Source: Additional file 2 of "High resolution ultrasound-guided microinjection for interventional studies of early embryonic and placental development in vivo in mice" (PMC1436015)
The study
The authors develop ultrasound-guided microinjection of fluorescent beads into chosen regions of the early mouse conceptus (embryonic days 6.5 and 7.5) in anaesthetised pregnant CD-1 mice, and test targeting accuracy and embryo survival.

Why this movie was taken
It is part of the basic description of the imaging, before the injection clips. It shows one E7.5 implantation site in longitudinal view, in a uterus exteriorized from an isoflurane-anaesthetised mouse; the caption mentions no injection. Single greyscale panel from a 40 MHz ultrasound biomicroscope (resolution about 50 µm); no dye or marker. Bright means echogenic (strongly reflecting), dark means echolucent (for example, fluid-filled). The regions of interest in the paper at this age are the amniotic cavity, exocoelomic cavity and ectoplacental cone region. The smallest scale divisions are 100 µm; rulers are in mm. Frame rate 34 per second; 88 frames, about 2.6 s. Printed acquisition time runs from 4:50:00 to 4:50:02 PM.

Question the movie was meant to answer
Which parts of the E7.5 conceptus can be told apart by real-time ultrasound inside the uterus?

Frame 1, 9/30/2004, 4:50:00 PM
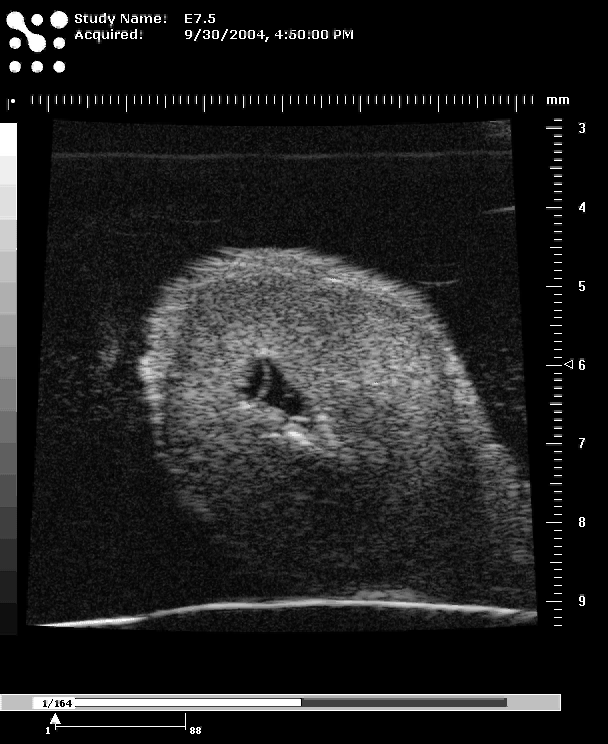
This implantation site is an embryonic day 7.5 mouse conceptus buried in maternal decidua, the swollen uterine stroma that surrounds and nourishes it before a placenta exists. The decidua appears as a broad field of speckle inside a more reflective outer rim, probably the myometrium and serosa; the far side is fainter, largely from loss of sound with depth.

At this stage, known anatomy places the gastrulating embryo around the amniotic cavity. The amnion, a thin sheet of ectoderm and mesoderm, separates that cavity from the mesoderm-lined exocoelom. Beyond lies the ectoplacental cone, whose trophoblast invades the decidua toward maternal blood.

Here the conceptus has already formed fluid-filled space: an echolucent cavity nearly 1 mm long, crossed by a thin curved partition. That partition is probably the amnion, drawn thicker than life by the roughly 50 µm resolution. The strongly reflecting tissue at one end is plausibly the ectoplacental cone region, making the chamber nearer it the exocoelom and the smaller, far chamber the amniotic cavity. Embryonic layers cannot be separated from decidua here.

The recording tests whether these compartments stay recognisable in real time. Growth would be negligible over 2.6 s, and a beating heart is not expected yet, so any motion would more likely come from the mother: blood flow, breathing or uterine contraction.

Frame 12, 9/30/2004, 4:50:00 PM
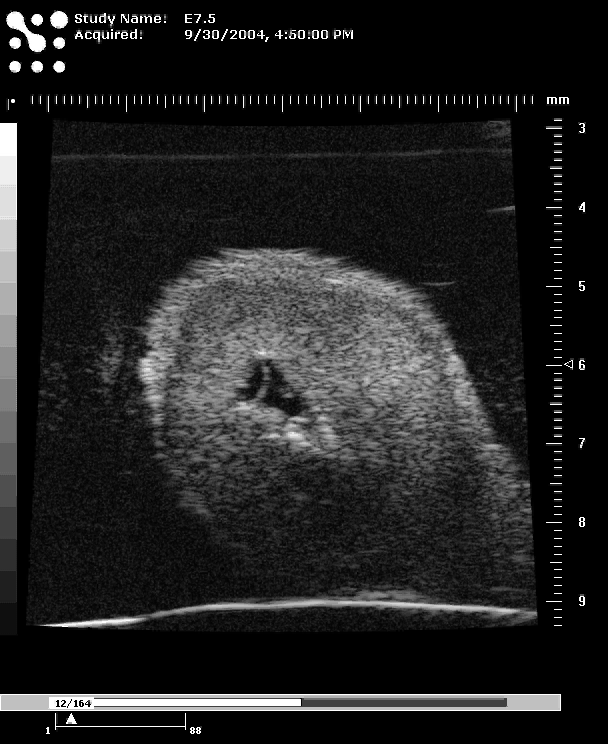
The conceptus holds its architecture over this roughly one-third of a second: both fluid chambers stay open, and the thin partition, probably the amnion, keeps its attachments at each end without sweeping or bulging. This suggests that no strong pressure difference or uterine contraction is deforming the cavities, since the decidual margin also stays in place.

The larger chamber, the presumed exocoelom, contains a small, faint echo near its wall that is easier to make out now. It could be tissue projecting into the fluid, such as the early allantoic bud known to enter the exocoelom around this stage, but it could equally be the wall caught at the edge of the slice.

The strong reflectors in the presumed ectoplacental region change slightly in outline. The fine texture of the decidua, far from any ectoplacental tissue, changes gradually too while the site keeps its height, so the whole site is probably slipping very slowly across the imaging plane. That explains the changing reflectors without maternal blood flow, which is not demonstrated.

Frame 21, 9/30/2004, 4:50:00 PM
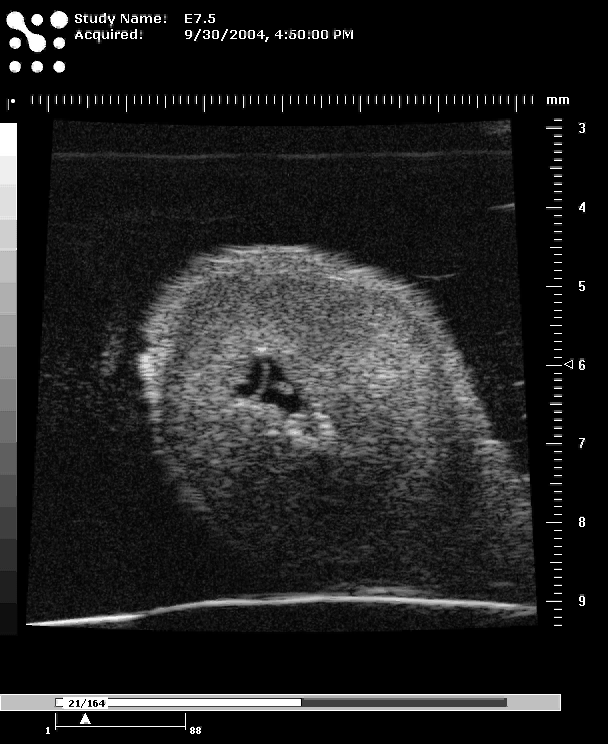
The whole implantation site is now being displaced as one body, most probably by the mother's breathing. After near-stillness in height, the uterine rim, decidua and embryonic cavities rise together by roughly 40–50 µm in the last two frames of the interval, and the reflective boundary beneath the uterus rises by a similar amount. A uterine contraction would be expected to squeeze the site, but both chambers stay open and the presumed amnion still spans the cavity, so the conceptus is carried along with little deformation.

The faint echo in the presumed exocoelom becomes a distinct rounded projection, 0.1–0.2 mm across. It sharpens before the lift begins, so the slow slip of the site across the slice, rather than the breath, probably brings it into view. This favours real tissue over speckle; an allantoic bud remains plausible, though a fold of chorion or cavity wall is possible.

The ectoplacental reflectors also begin to form a ring before the lift, around a less echogenic core that then becomes clear. The core is possibly a maternal blood space or a remnant of the ectoplacental cavity. No flow is demonstrated.

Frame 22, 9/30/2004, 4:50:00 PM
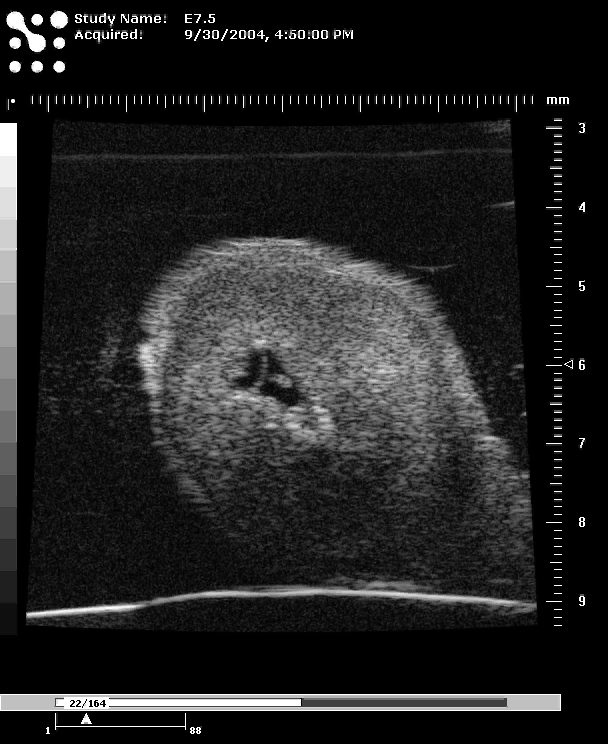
The mother's movement, most probably a breath, is now lifting the implantation site faster. Within a single frame (about 30 ms), the uterine rim, decidua and embryonic cavities rise together by about 90–110 µm, roughly 3 mm/s. The reflective boundary beneath the uterus rises by a similar amount on average, so the push seems to come from outside the site. One end of that boundary rises more than the other, but at this speed the time the beam takes to sweep the field could produce the difference, so a tilt is not established. Mice under isoflurane are known to take snatched breaths of about 200 ms separated by quiet pauses [PMC6154312], which fits this sudden start after near-stillness. A uterine contraction is less likely, because the decidua and both fluid chambers do not visibly shorten or collapse.

The rounded projection in the presumed exocoelom now looks longer and nearly reaches the presumed amnion, while the ectoplacental ring's core is less distinct. Embryonic tissue would not remodel this fast; these structures are probably being cut at a slightly different level as the site moves through the imaging plane.

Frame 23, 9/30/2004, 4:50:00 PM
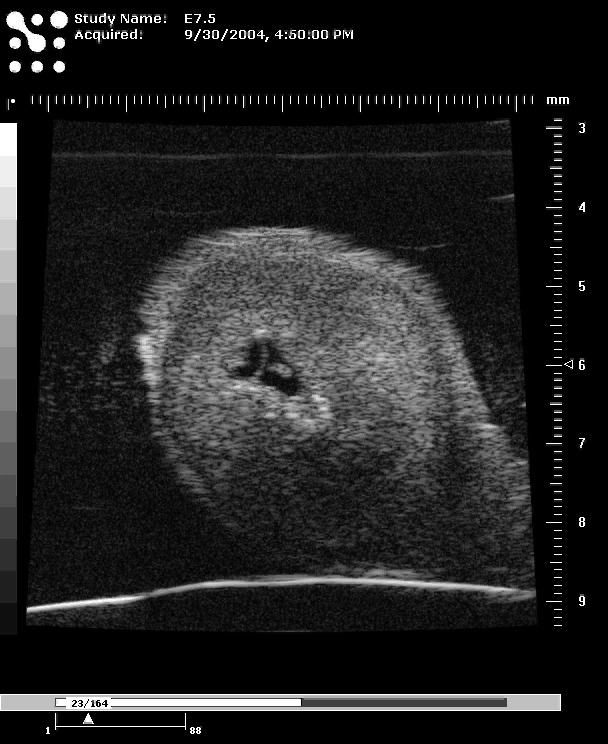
The mother's movement, still most simply a breath, is accelerating. The uterine rim, decidua and embryonic cavities rise together by about 130–135 µm in one frame (roughly 4.5 mm/s, up from about 3 mm/s), with only a slight sideways drift. The boundary beneath the uterus rises by the same amount on average, strengthening the case for a push from the mother's body. The end that lagged in the previous frame now rises more (about 150 µm against 90 µm), so the boundary is nearly level again; beam-sweep timing explains this better than a growing tilt.

The decidua transmits the lift without visible squeezing: the distance from uterine rim to cavities hardly changes, both chambers stay open, and the presumed amnion still spans the fluid. Soft, fluid-filled tissue resists volume change, so the conceptus probably rides along largely undeformed.

The projection in the presumed exocoelom persists as a discrete oval, supporting real tissue, though not settling whether it is allantois. The ectoplacental ring's core has nearly filled in, more likely from a shifted slice than from emptying of a blood space.

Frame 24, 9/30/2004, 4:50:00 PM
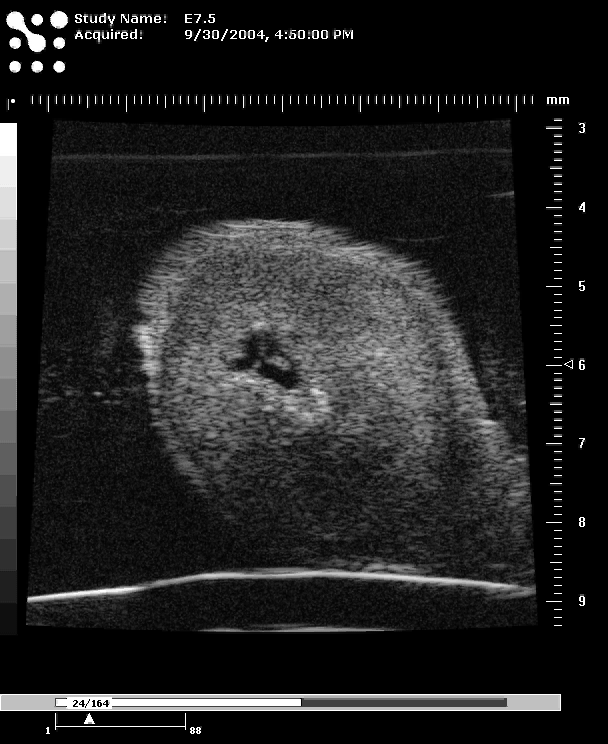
The mother's movement, still most simply a breath, continues to lift the implantation site but is slowing. The uterine rim, decidua and embryonic cavities rise about 80–100 µm in this frame (roughly 3 mm/s, down from about 4.5 mm/s), and the boundary beneath the uterus rises by a similar amount on average. The end of that boundary in the lead has swapped once more, so the difference still reads as beam-sweep timing rather than tilt. A quick start followed by slowing fits the rising phase of a single breath, though no return stroke has been seen yet.

The decidua keeps its depth between uterine rim and cavities, so there is still no sign of contraction. The upper part of the presumed amnion fades, and the fluid on both sides of it looks hazier. The oval projection persists and now almost reaches the partition's lower end, so it nearly divides the presumed exocoelom into a small upper limb beside the amnion and a sharper elongated lumen toward the ectoplacental pole. The membrane has probably not torn or shifted in 30 ms. More likely, tissue is passing through the slice, so contact between projection and amnion cannot be judged.

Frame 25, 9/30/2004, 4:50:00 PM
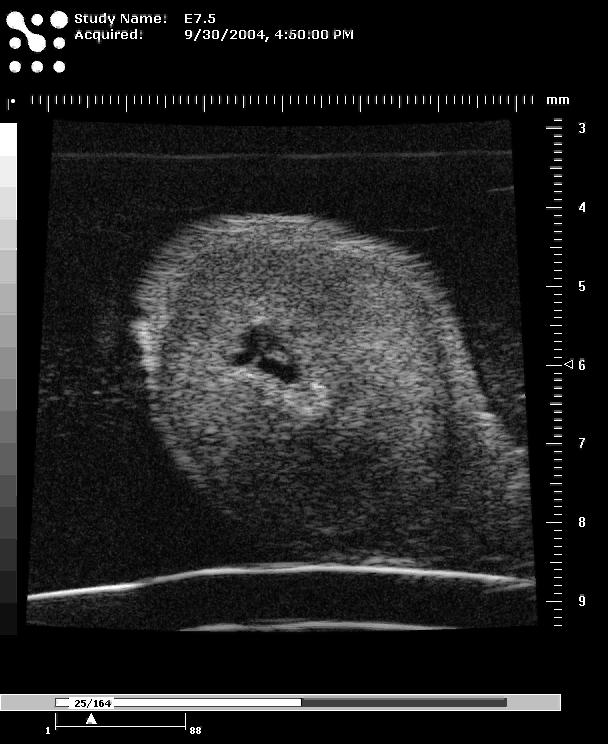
The mother's movement, still most simply a breath, keeps lifting the implantation site, a little more slowly. The uterine rim, presumed ectoplacental region and cavities rise together by about 70–80 µm in this frame (roughly 2.5 mm/s), so the lift has not yet reversed. The boundary beneath the uterus rises by about the same average amount and lies almost parallel to its resting position, so no real tilt has built up. A deeper reflective surface comes further into view, consistent with a push from below the uterus.

The decidua still keeps its depth between rim and cavities, arguing against contraction. Faint echoes fill the upper ends of both chambers on either side of the fading presumed amnion, including the presumed exocoelom's upper limb beyond the oval projection. The exocoelom's elongated lower lumen and the lower part of the far chamber stay clearly fluid-filled. Real fluid loss would not be expected in 30 ms; chamber wall or amnion is more probably entering the slice thickness. The oval projection now blends with the partition, so this plane cannot tell allantois from amnion or chorion.

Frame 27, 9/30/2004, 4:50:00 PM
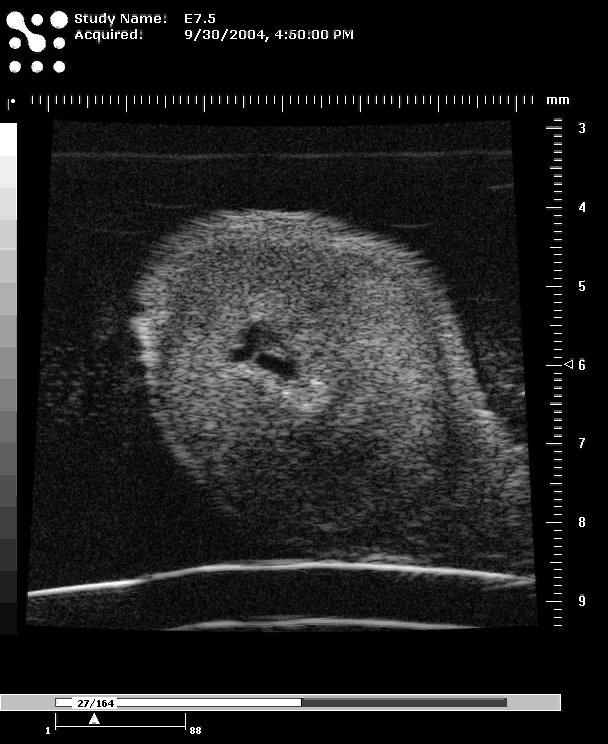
The lift, most probably the mother's breath, is running out: the uterine rim, decidua, cavities and ectoplacental reflectors rise together only about 50 µm over two frames (under 1 mm/s, down from about 2.5). The site now stands nearly 0.5 mm above its starting height. The boundary beneath the uterus has risen by almost the same total. This fits the approach to peak displacement, though no reversal is visible yet.

The conceptus still shows no squeezing, since the depth from rim to cavities is kept. The oval projection fades into speckle, and the upper ends of both chambers, on either side of the presumed amnion, fill with haze until the partition between them is hard to follow. The elongated lower lumen of the presumed exocoelom remains a sharp fluid space, as does the lower part of the presumed amniotic chamber. A uterine contraction would be unlikely to fade one end of two separate chambers so evenly, so the slice has probably moved toward the cavities' edge, through embryonic wall or decidua. The projection is therefore probably small or narrow across the slice, which fits an allantoic bud or a fold equally well.

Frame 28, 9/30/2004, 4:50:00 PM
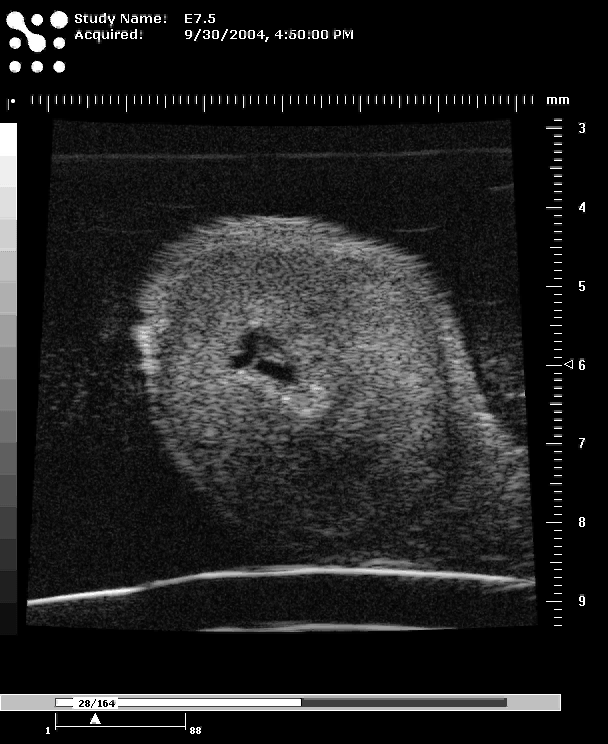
The mother's movement has reversed, which supplies the return stroke expected of a breath. The uterine rim, decidua, cavities and ectoplacental reflectors sink together by about 70–80 µm in one frame (roughly 2.5 mm/s), and the boundary beneath the uterus sinks by the same amount on average while the deeper surface begins to slip back out of view. The end of the boundary that led the first fast rise now falls furthest and ends lower than the other, relative to rest, although the site is still about 0.4 mm up. A real tilt would not overshoot like this; beam-sweep timing would. A rise and a prompt fall, both shared with whatever lies beneath the uterus, fit chest or abdominal wall recoil better than a uterine contraction, which would usually last seconds.

The conceptus is lowered without visible squeezing, and rim-to-cavity depth is kept. The presumed exocoelom's lower lumen stays open, but its upper limb and the top of the far chamber remain hazy, and the oval projection has not regained its outline. If slice shift explains those losses, they should recover as the site returns to its original plane.

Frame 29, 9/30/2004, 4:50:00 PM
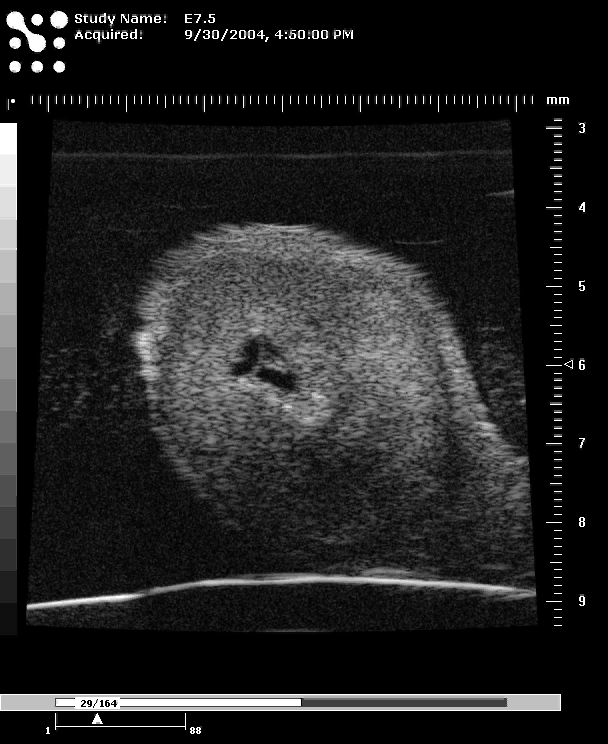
The mother's movement, most simply the recoil phase of a breath, is now lowering the implantation site faster. The uterine rim, decidua, cavities and presumed ectoplacental reflectors sink together by about 100 µm in one frame (roughly 3.5 mm/s, up from about 2.5). The boundary beneath the uterus sinks by the same average amount, so uterus and underlying body wall still move as one. The deeper surface has almost left view.

The decidua still carries the conceptus down without obvious squeezing. The presumed amniotic chamber sharpens again into a clear arm. Across the faint trace of the presumed amnion a dim patch marks the upper limb of the presumed exocoelom, with weak echoes where the oval projection had been separating it from the sharp lower lumen. Chambers would be unlikely to lose and regain fluid this quickly, so the recovery supports a shifting slice through unchanged compartments. The projection is still too indistinct to identify.

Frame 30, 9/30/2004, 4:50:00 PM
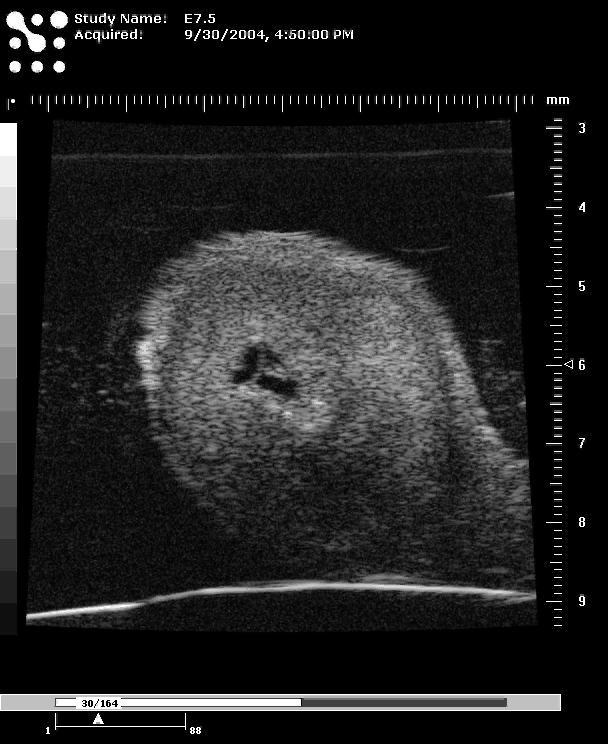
The mother's recoil, most simply the end of a breath, keeps lowering the implantation site at a nearly steady pace. The uterine rim, decidua, cavities and presumed ectoplacental reflectors sink together by about 90 µm in this frame (roughly 3 mm/s), with barely any sideways drift. The boundary beneath the uterus sinks with them, and the deeper surface has now left view.

The decidua again transmits the movement without obvious squeezing. The presumed exocoelom's lower lumen stays sharply fluid-filled, and the presumed amniotic chamber keeps the clear arm it regained. Between that arm and the dim upper limb of the exocoelom runs a thin strand in the position of the presumed amnion. The echogenic tissue below the limb lies where the rounded projection lay, on the exocoelomic side, so it is probably the same projection cut near its edge, but its outline is too weak to identify it. Recovery of the original view is therefore partial, as expected before the site has settled.

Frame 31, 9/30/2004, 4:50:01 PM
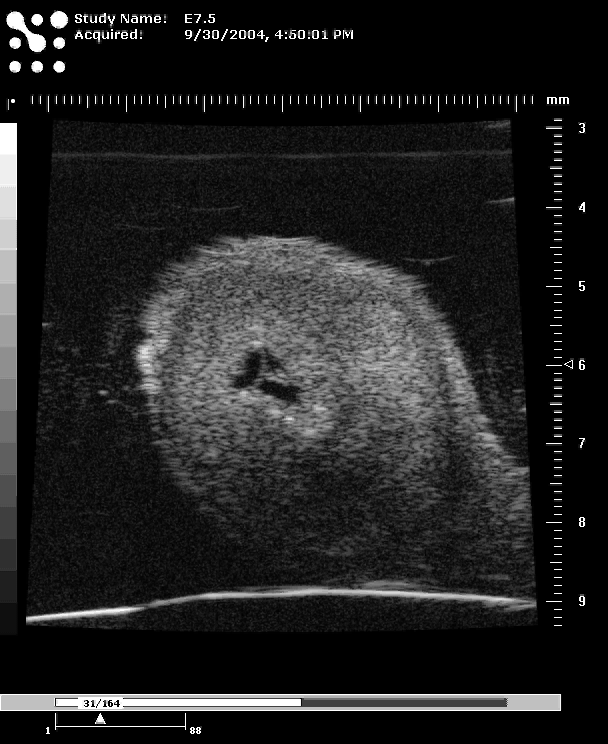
The mother's recoil, most simply the end of a breath, is slowing. The uterine rim, decidua, cavities and presumed ectoplacental reflectors sink together by only about 60–70 µm in this frame (roughly 2 mm/s, down from about 3), with slight sideways drift, and the boundary beneath the uterus falls by a similar amount. About two-thirds of the lift has been undone, so the site is still above its resting position.

The conceptus shows no squeezing. The presumed amnion is easier to follow as a thin strand between the clear arm of the presumed amniotic chamber and the upper limb of the presumed exocoelom, which further supports a returning slice. The echogenic tissue between that upper limb and the exocoelom's elongated lower lumen occupies the place of the earlier rounded projection. It therefore lies on the exocoelomic side, where an allantois would grow; allantois stays possible, but a fold of wall or chorion is not excluded.

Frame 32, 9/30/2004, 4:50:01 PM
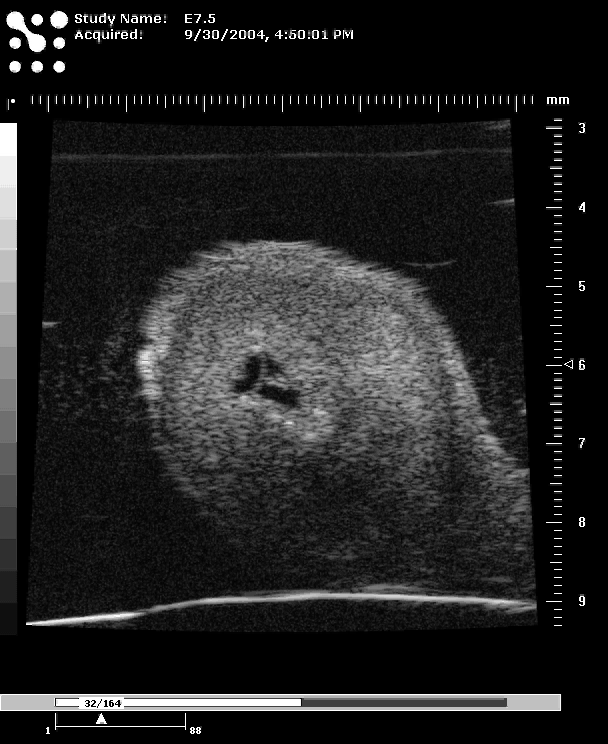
The mother's recoil, most simply the end of a breath, is still lowering the implantation site as it loses pace. The uterine rim, cavities and presumed ectoplacental reflectors sink together by about 50–60 µm in this frame (just under 2 mm/s, a little slower than the previous frame). The boundary beneath the uterus slows in step, as expected if the underlying body wall is nearing rest.

The decidua keeps its rim-to-cavity depth, so the conceptus still rides down without visible squeezing. The presumed amnion still separates the presumed amniotic chamber's arm from the presumed exocoelom's upper limb, and the echogenic tissue between that limb and the exocoelom's lower lumen persists. Its persistence favours real tissue over speckle but does not identify it; it remains streaky, without the clear oval outline of the earlier projection.

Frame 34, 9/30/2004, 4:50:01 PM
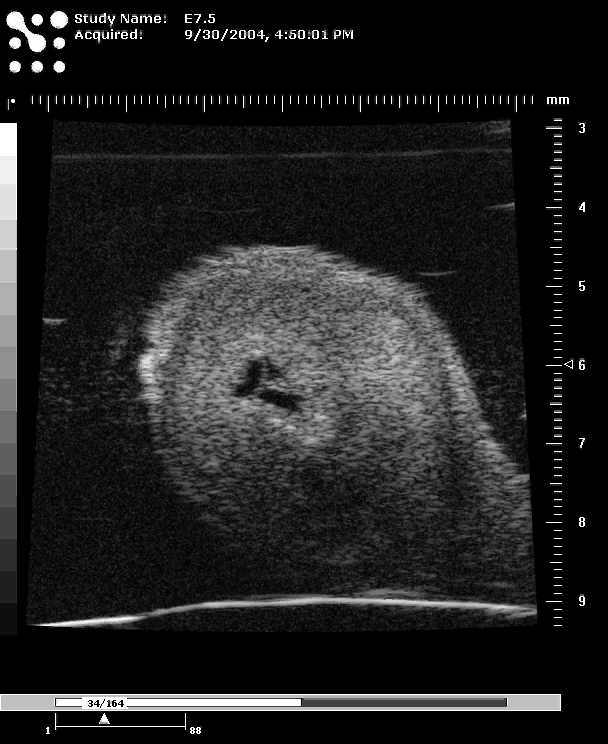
The mother's recoil, most simply the tail of a breath, is fading: the uterine rim, decidua, cavities and presumed ectoplacental reflectors sink together by only about 50–60 µm over two frames (roughly 1 mm/s, down from just under 2), and the boundary beneath the uterus follows. About nine-tenths of the lift is now undone. Such a decelerating return probably reflects passive elastic recoil of the mother's body wall, damped by soft tissue and surrounding fluid.

The conceptus still shows no squeezing. The presumed amnion still separates the presumed amniotic chamber from the open presumed exocoelom, whose upper limb and lower lumen remain divided by echogenic tissue. That tissue has not regained the rounded outline of the projection even this close to resting height, so the slice has probably not recovered its original plane.

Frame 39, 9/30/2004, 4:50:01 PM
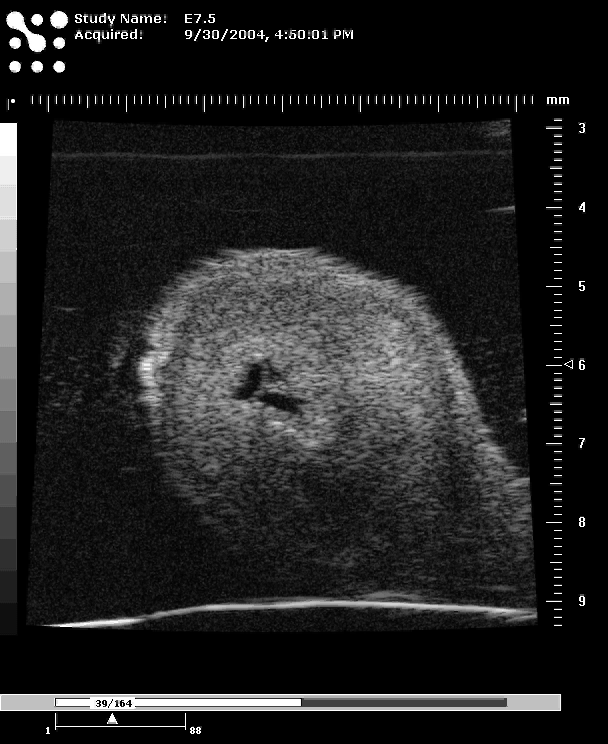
The mother's body is settling into what is probably the quiet pause after a breath. The uterine rim, decidua, cavities and presumed ectoplacental reflectors sink together by only about 30–50 µm over five frames (roughly 0.3 mm/s, down from about 1). The boundary beneath the uterus falls by a similar amount. The site is within about 20 µm of its starting height. This slow final creep suggests viscous damping by soft tissue and fluid rather than active muscle.

The conceptus shows no lasting deformation: the presumed amniotic chamber keeps its clear arm, and the presumed exocoelom keeps its elongated lower lumen, while the exocoelom's upper limb beyond the presumed amnion is fading. The rounded projection has not returned, so near-complete recovery of height has not restored the original view. A residual offset across the slice is the likeliest reason, since embryonic tissue would not be remodelled by one breath.

